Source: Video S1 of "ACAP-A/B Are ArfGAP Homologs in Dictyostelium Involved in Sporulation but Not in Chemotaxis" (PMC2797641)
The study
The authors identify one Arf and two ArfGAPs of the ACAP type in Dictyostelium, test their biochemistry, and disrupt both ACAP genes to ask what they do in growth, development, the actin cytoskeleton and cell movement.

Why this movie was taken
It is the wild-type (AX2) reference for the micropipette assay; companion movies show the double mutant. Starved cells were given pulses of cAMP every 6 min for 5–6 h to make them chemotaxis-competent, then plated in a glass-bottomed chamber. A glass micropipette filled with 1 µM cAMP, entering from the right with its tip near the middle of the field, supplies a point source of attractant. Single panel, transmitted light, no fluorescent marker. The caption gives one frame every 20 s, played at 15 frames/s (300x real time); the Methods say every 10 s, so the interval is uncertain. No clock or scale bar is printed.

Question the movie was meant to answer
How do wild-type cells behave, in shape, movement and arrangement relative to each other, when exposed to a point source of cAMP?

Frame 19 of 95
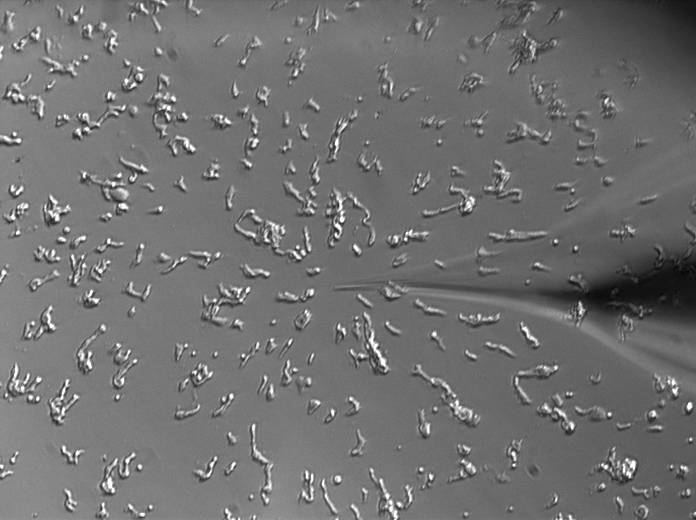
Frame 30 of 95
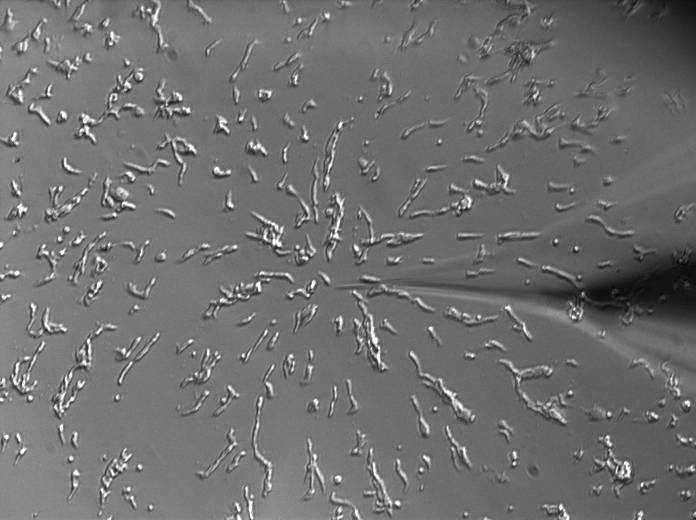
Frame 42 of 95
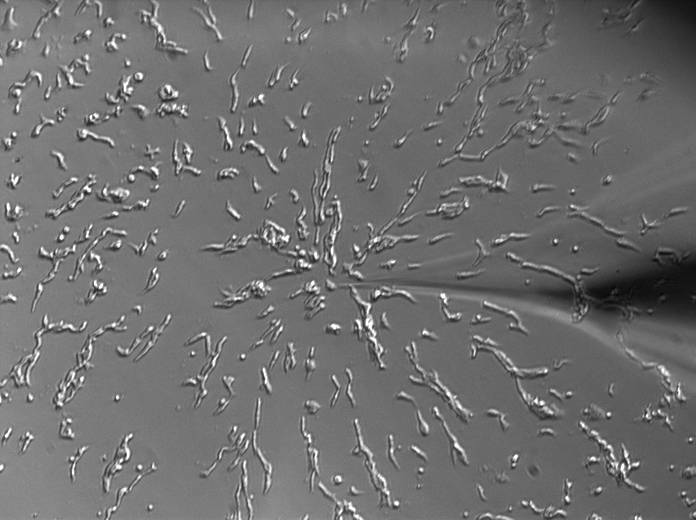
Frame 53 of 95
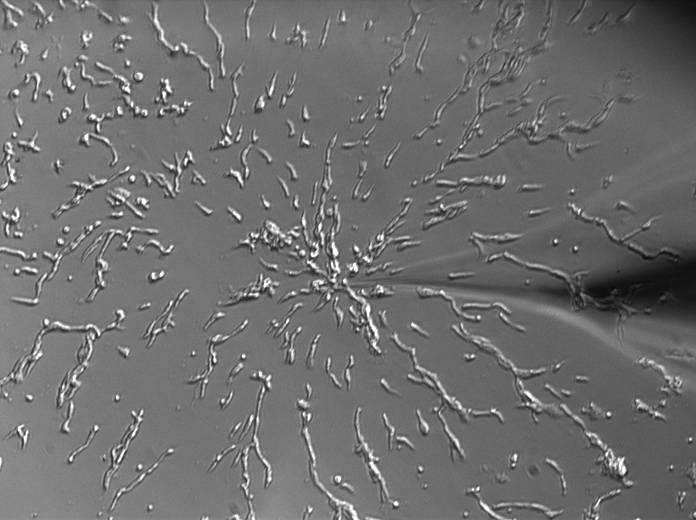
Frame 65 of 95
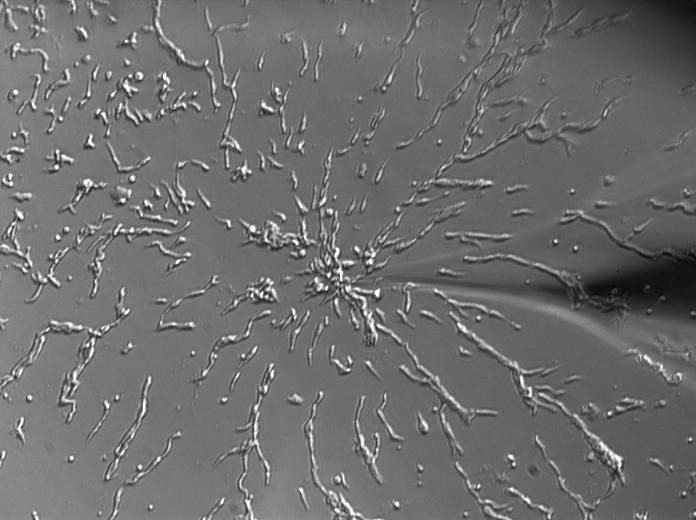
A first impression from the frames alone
Recruitment is lopsided: distant upper-left cells stay disordered while lower-left cells at similar range align early. Seen: lower-left clumps send out arms by about frame 19 and become inward-pointing files by about frames 46-60. Many upper-left cells remain round, clumped or differently oriented at frame 95. The notes blame a weak gradient, but distance alone does not obviously explain this, because the two regions lie at broadly comparable range. Inference: the upper-left cells look more crowded, so local cAMP release, or degradation by phosphodiesterase, could mask the needle. A jet or flow from the needle, or uneven developmental state, are alternatives.

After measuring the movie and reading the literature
Lopsided recruitment suggests a skewed attractant cloud
In one movie of amoebae drawn to a needle releasing attractant, cells to the upper left were guided later and less well than cells equally far away to the lower left, and the paths of the other distant cells suggest, without proving, that the attractant cloud was skewed toward the upper left.

The cause cannot be tested in these files: no dye marks the gradient and no usable tracer shows fluid movement. What follows separates what is seen from what is inferred.

Seen, in one wild-type movie: starved Dictyostelium to the upper left of the cAMP needle were recruited later and less tidily than cells equally far away to the lower left. In mirrored boxes the sides were equal in frames 1-9; in frames 12-17 the lower left was faster inward in 21 of 25 pairs (0.63 against 0.21 px/frame). Alignment of upper-left objects stayed near zero while the lower left reached about 0.6. The claim needs trimming. Upper-left streams did form late, the gap was not significant in frames 46-65, and lower-left cells beyond 250 px started early but pointed above the tip. Drift and optics are not to blame. The lower-left burst followed a visible nudge of the needle in frames 9-11.

Crowding was the suggested cause. The upper left is denser, but early on density had no negative effect. One mutant movie (S2) has the same weak upper left without crowding; S3 and S4 have a crowded upper left guided better than the lower left in 9 of 10 windows. Later, density ranks disorder as well as anything else I measured, so crowding may contribute then.

A better early clue lies in the other cells. Those near the needle headed for its tip; distant cells, with the upper left excluded, converged about 180 px up-left of it, and synthetic cells aimed at the tip did not. No mound sat there. A point source with drifting fluid fitted better than a needle plus second source in 5 of 5 windows of S1 after frame 12 and S2, and improved prediction of held-out upper-left headings in the same five.

Several results count against this. S3 and S4 do not share the pattern; S3 ends with an up-left offset but a well-guided upper left; a second source fits S1 frames 1-9 and part of S3 slightly better; late gains are small.

I infer an off-centre cAMP field (about 65%), with fluid drift or a jet its likeliest cause (about 50%). Fig 6B prints the lopsided frame without comment. Flow carrying cAMP past attached cells is known (PMC5874059). In this movie, distance from the tip was a poor stand-in for guidance.

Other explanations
1. Crowding (relay or phosphodiesterase masking the needle): about 25% as main cause, probably a later contributor. For: UL denser in S1 (area 0.246 vs 0.175); density coefficient -0.06 to -0.09 after frame 26; late rank weight -0.37 (S1) and -0.33 (S2), equal to or stronger than the gradient term; within UL, coherence falls with density (r -0.43 to -0.54 after frame 26). Against: early, when the asymmetry is largest, density effect is +0.04; S2 has the asymmetry without UL crowding (0.153 vs 0.150); S3 and S4 have a crowded UL guided as well as or better than LL in 9 of 10 windows. cAMP and its breakdown were never imaged: untested.
2. Competing aggregation centre or off-screen endogenous wave: about 15%. For: distant cells do converge off the tip; second source beats the tip alone, and beats drift in S1 frames 1-9 and part of S3. Against: no four-sided inflow at three tested points, no UL mound. An off-screen wave was not tested directly.
3. Uneven developmental state: under 5%. UL cells are as motile late (1.2-1.3 px/frame), elongate and stream; it would not bend the paths of other sectors. No marker tests it.
4. Distance alone: rejected for frames 12-45; within UL, distance does matter (r about -0.6).
5. Optics, drift, focus: rejected.

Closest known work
Nearest opened: PMC5874059 (passages read): imposed buffer flow carries cAMP downstream while Dictyostelium stay attached, reshaping waves. Same: moving fluid reshapes the cAMP field. Differs: deliberate mm/min channel flow and self-made waves, no needle. What is left as new: only the measured off-centre convergence and one-sided lag in a micropipette movie, with the fluid cause unproven.
PMC3642071 (passages read): secretion versus degradation decides between uncorrelated motion, streams and clumps in an external linear gradient; the crowding idea. Differs: model and linear chamber.
PMC6408547 (passages read): modelled centres arise at higher cell density. Differs: no needle; no centre is seen here.
PMC4272253, PMC5445419, PMC5507070: search openings only, not opened. No searched title or opening reports off-centre convergence in this assay; the search covers titles and abstracts of open papers, so older methods papers may be missed.

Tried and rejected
Optical, drift and DIC-shear artefacts. Distance alone. Local UL centre at three points: no four-sided inflow, while the tip showed it. Second-source model: worse in 5 of 5 S1/S2 windows from frame 12 on, but better in S1 frames 1-9 and 2 of 3 S3 windows. Density as early main cause. Drifting debris: no usable tracer, so flow neither shown nor excluded. Drift model in S3/S4: adds little and points elsewhere. Tip positions were read by eye and held fixed although the needle moved at frames 9-11.

